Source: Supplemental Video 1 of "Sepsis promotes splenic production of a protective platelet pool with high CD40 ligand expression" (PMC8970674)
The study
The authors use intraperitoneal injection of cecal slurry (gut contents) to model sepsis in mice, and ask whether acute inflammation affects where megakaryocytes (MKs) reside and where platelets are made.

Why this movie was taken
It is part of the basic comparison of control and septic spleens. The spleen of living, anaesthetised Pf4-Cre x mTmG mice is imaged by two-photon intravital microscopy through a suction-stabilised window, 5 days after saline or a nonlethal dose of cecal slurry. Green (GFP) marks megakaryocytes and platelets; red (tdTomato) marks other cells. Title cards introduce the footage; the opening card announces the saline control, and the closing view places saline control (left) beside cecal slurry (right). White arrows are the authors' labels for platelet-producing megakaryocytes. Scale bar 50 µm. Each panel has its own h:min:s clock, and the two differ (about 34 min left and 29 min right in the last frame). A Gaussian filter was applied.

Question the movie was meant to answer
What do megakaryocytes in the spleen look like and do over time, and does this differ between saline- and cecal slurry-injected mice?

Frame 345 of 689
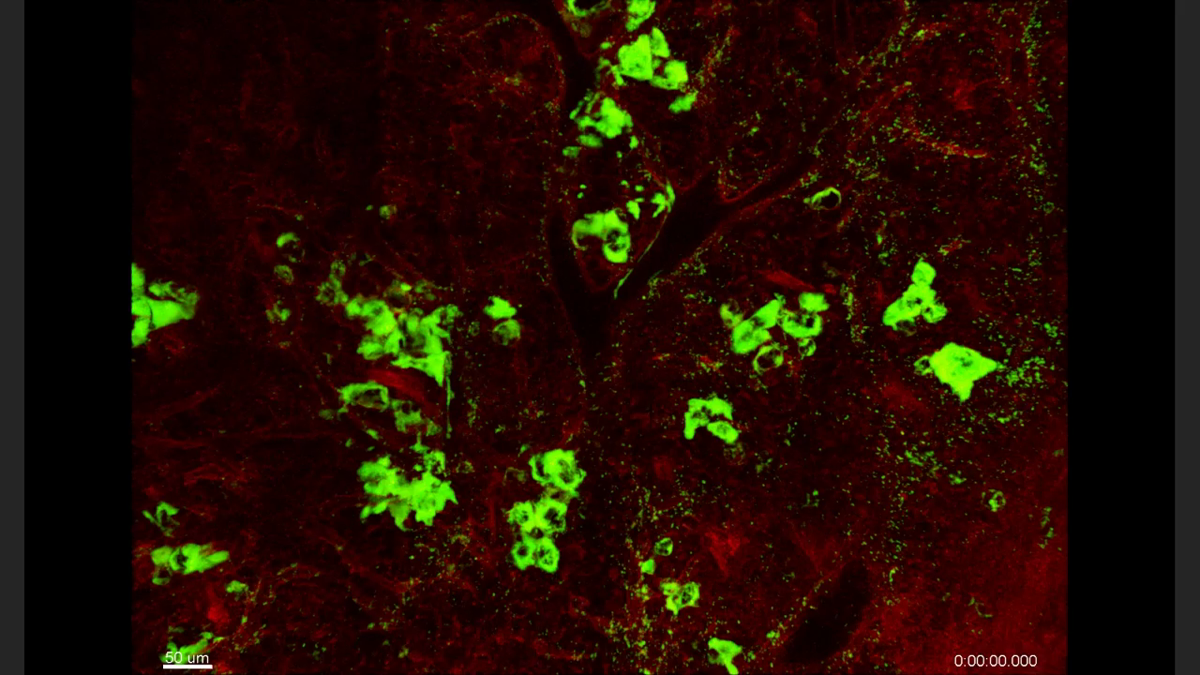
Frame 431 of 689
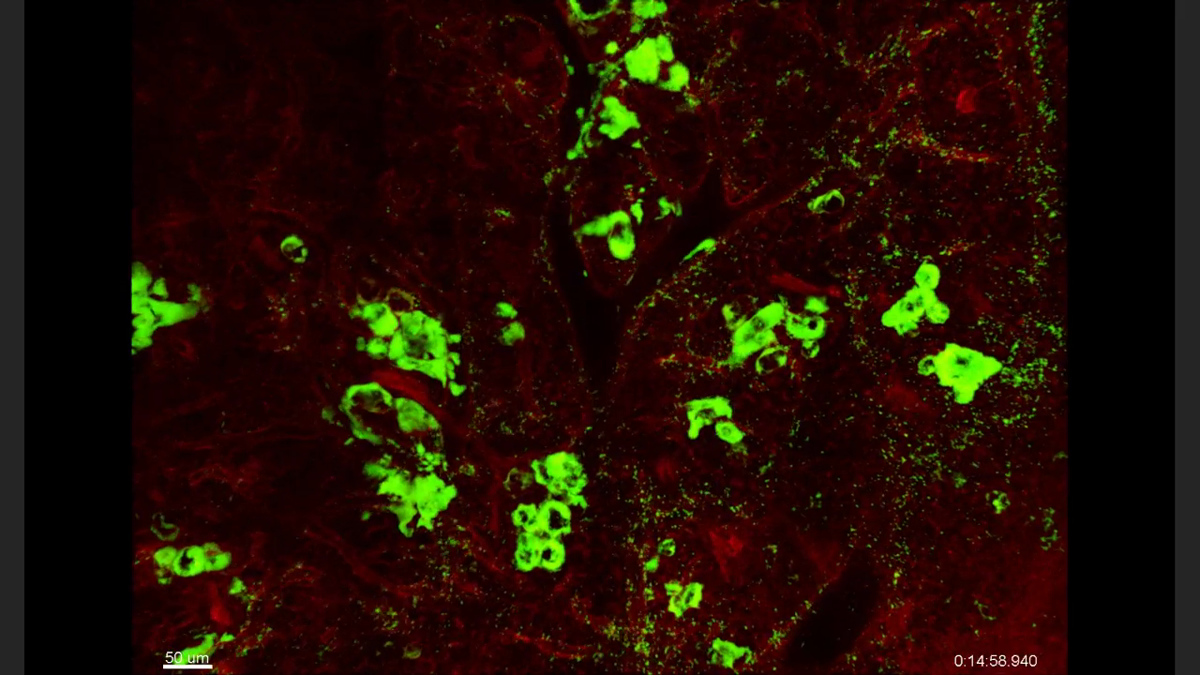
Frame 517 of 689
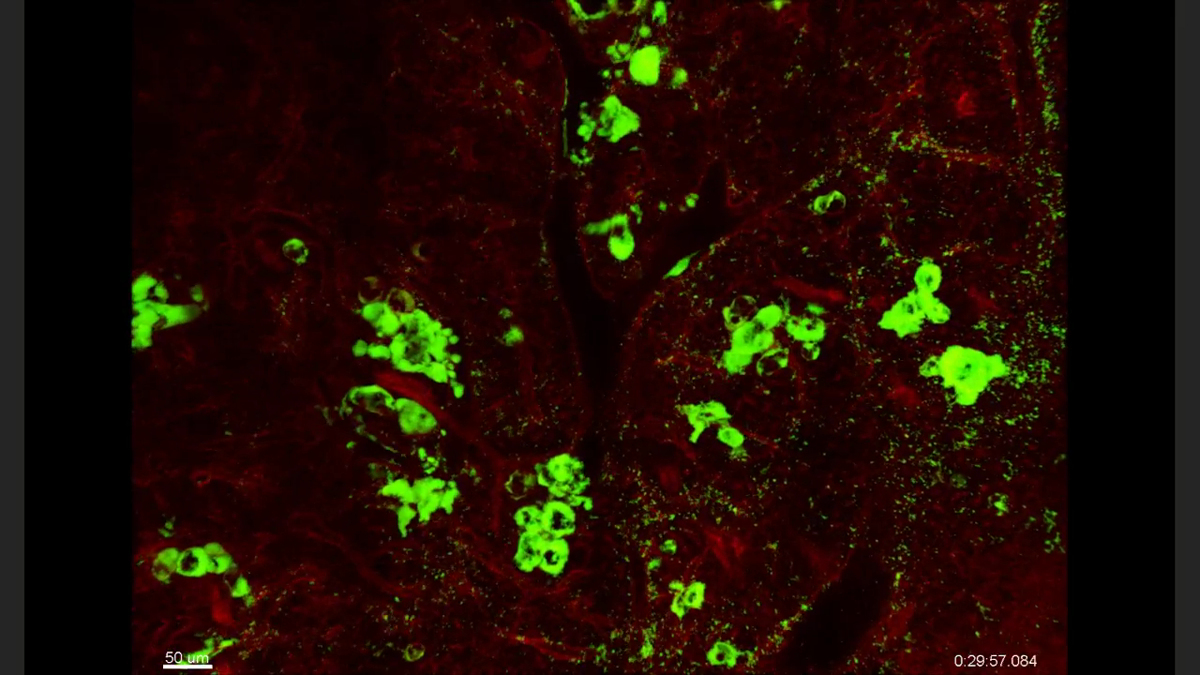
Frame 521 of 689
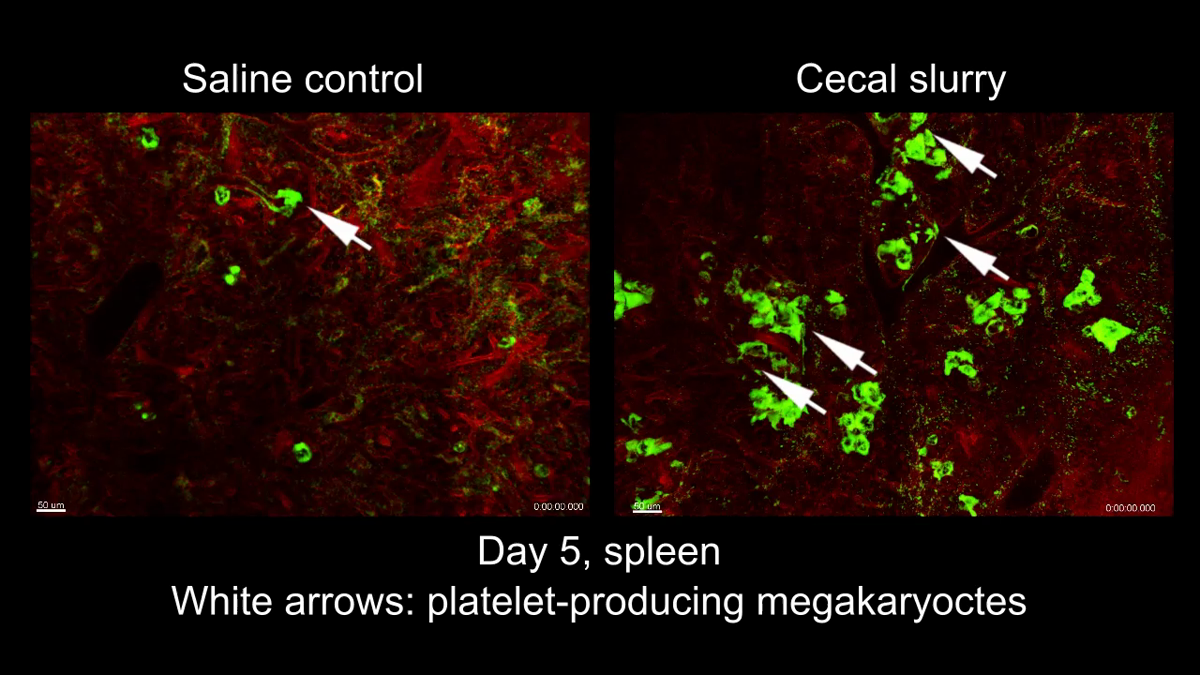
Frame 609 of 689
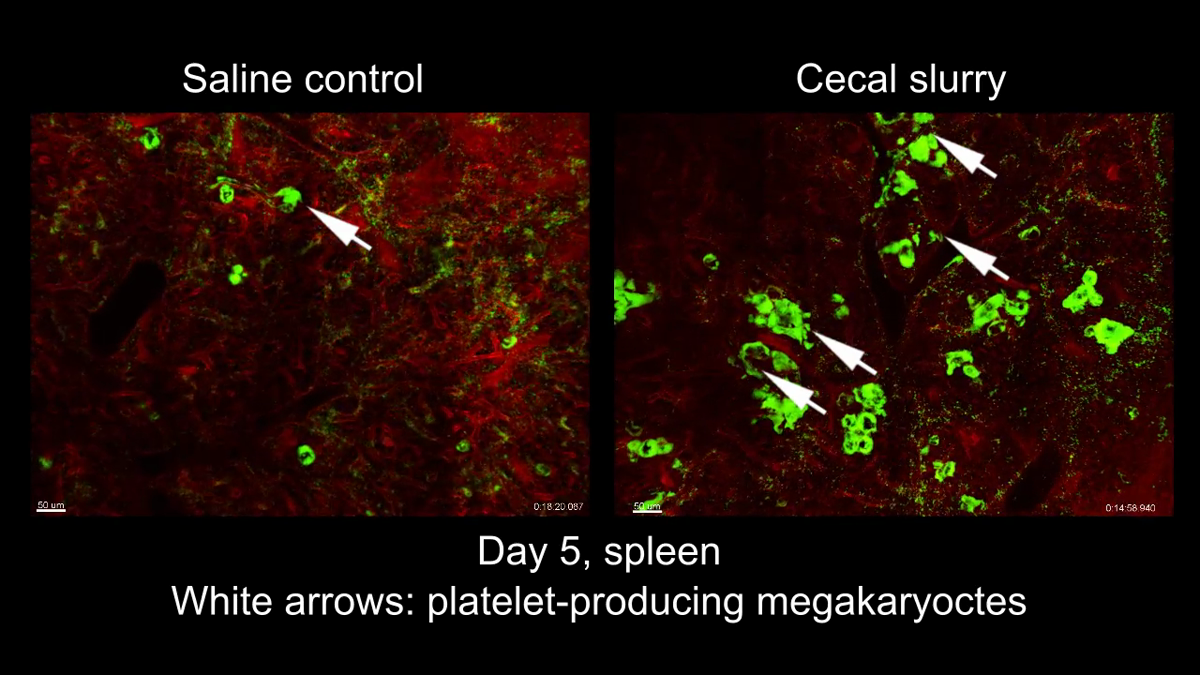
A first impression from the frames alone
A spindle-shaped GFP-positive body stays on the channel wall and moves back and forth for about 18 minutes. Frames: the body is absent at about 8:27 and present by 11:43. It has a thicker end at 14:59, is spindle-shaped and nearer the fork at 21:29, is short and blunt and projects toward the lumen at 25:23, and is a tapered spindle farther back by 28:39-29:57. Strands on the facing wall vanish between scans, but this one reverses and reshapes. Inference: it could be a captured proplatelet or megakaryocyte fragment that stays contractile or tethered, the intravascular end of a megakaryocyte lying below the plane, or a crawling Pf4-Cre-recombined leukocyte. If it is a fragment, shed megakaryocyte material may lodge and be processed inside splenic vessels instead of leaving at once.

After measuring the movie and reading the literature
Megakaryocyte-like piece shuttles along a spleen vessel wall
In one septic mouse's spleen, a bright 25-40 µm piece, probably megakaryocyte material pushed into the vessel, appears at one spot on the wall and slides about 30 µm out, back and out again over 19 minutes without being washed away.

Splenic megakaryocytes in septic mice sit beside vessels and push material into them. Does one bright body on the outer wall of a forked channel show more than that? The limits first: this is one body in one mouse, with no nuclear dye, leukocyte marker, flow tracer or separate depth planes, and my tether tests were negative or weak.

The body is real. It is absent at 9.8 min, present at 10.4 min and in all 31 remaining scans. It starts as a small blob at one spot on the wall. For about six minutes its rear stays there while its area and green signal more than double. The whole body then slides about 34 µm toward the fork, returns about 27 µm, and moves out again about 35 µm. It is in turn a hook lifted into the lumen, a spindle and a blunt peg. Neighbouring tissue drifts by 2.5 pixels or less, and tissue change runs essentially one way while the body reverses twice. Drift or focus cannot easily produce that.

It is not as special as the first reader thought. GFP strands on the facing wall, beside a visible megakaryocyte mass, also persist and go back and forth. None of the three other movies opened shows a clear reversing body; only one strand there was measured, and it shortened and faded.

The best reading, about 72%, is megakaryocyte material pushed into the vessel, which elongates and retracts. Fixed-site appearance, length, brightness and the facing-wall example support it. Against it, no parent cell is seen, and no link to the wall spot is visible in the last three scans. It may have detached, or the link may be out of plane. A crawling leukocyte (about 18%) remains open: some 13% of leukocytes are green in this kind of reporter, and patrolling monocytes crawl at similar speeds and turn back. Length and brightness argue against it.

The authors already picture the object: Figure 1C shows the same fork and spindle with an arrow that appears to mark platelet production. Supplemental Figure 2C shows another splenic megakaryocyte whose extensions change over 30 minutes. The passages read do not describe this body's movement. In bone marrow, Brown et al. reported protrusions that extend and retract inside sinusoids over 20 minutes, anchor to endothelium and can be fully separated from the parent. What remains new is a splenic example on a wall without a visible parent cell. That a detached fragment moves itself is untested and given 10%. A z-stack with CD41, CD45, a nuclear dye and a flow tracer would decide.

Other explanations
(1) Crawling Pf4-Cre-recombined leukocyte, about 18%. For: about 13% of leukocytes are mG-positive in mT/mG;PF4-Cre mice (PMC8037568); patrolling monocytes move about 7.5-19 µm/min in microvessels, with or against flow, with hairpins and loops (PMC5742122), close to the 6 µm/min here; a moving rear, near-constant area after scan 20 and lack of a visible tether also fit. Against: 25-42 x 9 µm is long for a leukocyte (established knowledge); MK-like brightness; only 27-38 green components of 30-110 px at threshold 100 in the field, which does not exclude some leukocytes among them.
(2) Static object crossing the focal plane, about 5%. Against: near-steady tissue change versus two reversals; drift 2.5 px or less versus about 35 µm. Slow focal change could still explain the sudden onset or hide an attachment. The paper does not say whether the movie is a projection of its 10 µm stacks.
(3) Sliding platelet aggregate, about 5%. Against: cohesive smooth shape; not excluded.
Driver, not a separate identity: passive movement of held material by changing flow versus active contraction. Not separable without flow imaging.
Duplicate or spliced scans: excluded.

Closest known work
Nearest, PMC6211653 (opened; Brown 2018): in mouse bone marrow, two MK extensions protrude and retract in the sinusoid lumen over a 20-min movie, not in a coordinated manner, so flow alone was thought insufficient; protrusions anchor to the luminal endothelium, and one was found completely separate from its parent by electron microscopy. Same: time scale, reversal, size class, uncertain attachment. Different: bone marrow, GPIb and EM identification. Left as new: the same kind of movement in a splenic vessel of a septic mouse, along a wall with no visible parent cell.
PMC8970674 (opened, source): pictures and arrows the body, no dynamics of it.
PMC8037568 (opened): GFP-positive leukocytes in this reporter. PMC5742122 (opened): monocyte patrolling kinetics. PMC10572188 (opened in part): embryonic Pf4-Cre mTmG platelet budding and proplatelets. PMC3531453 (abstract opening only): Pf4-Cre recombines in stem cells and progeny. Kowata 2014 and Lefrançais 2017 were seen only as cited in PMC6211653.

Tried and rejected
Tether: median-intensity test negative, weakest-link test weak and mixed, negative in the last three scans. Uniqueness of the outer-wall body: rejected, because facing-wall strands also persist and go back and forth. Local pre-arrival brightening: not specific. Red/green ratio: uninformative, body 0.36-0.46 and MKs 0.43-0.45 share the display colour. Drift, focus and duplicated frames: do not explain the motion. Shedding of beads near scans 32-33 (green 44.6k to 35.3k): too close to noise. Literature searches found no closer spleen paper.

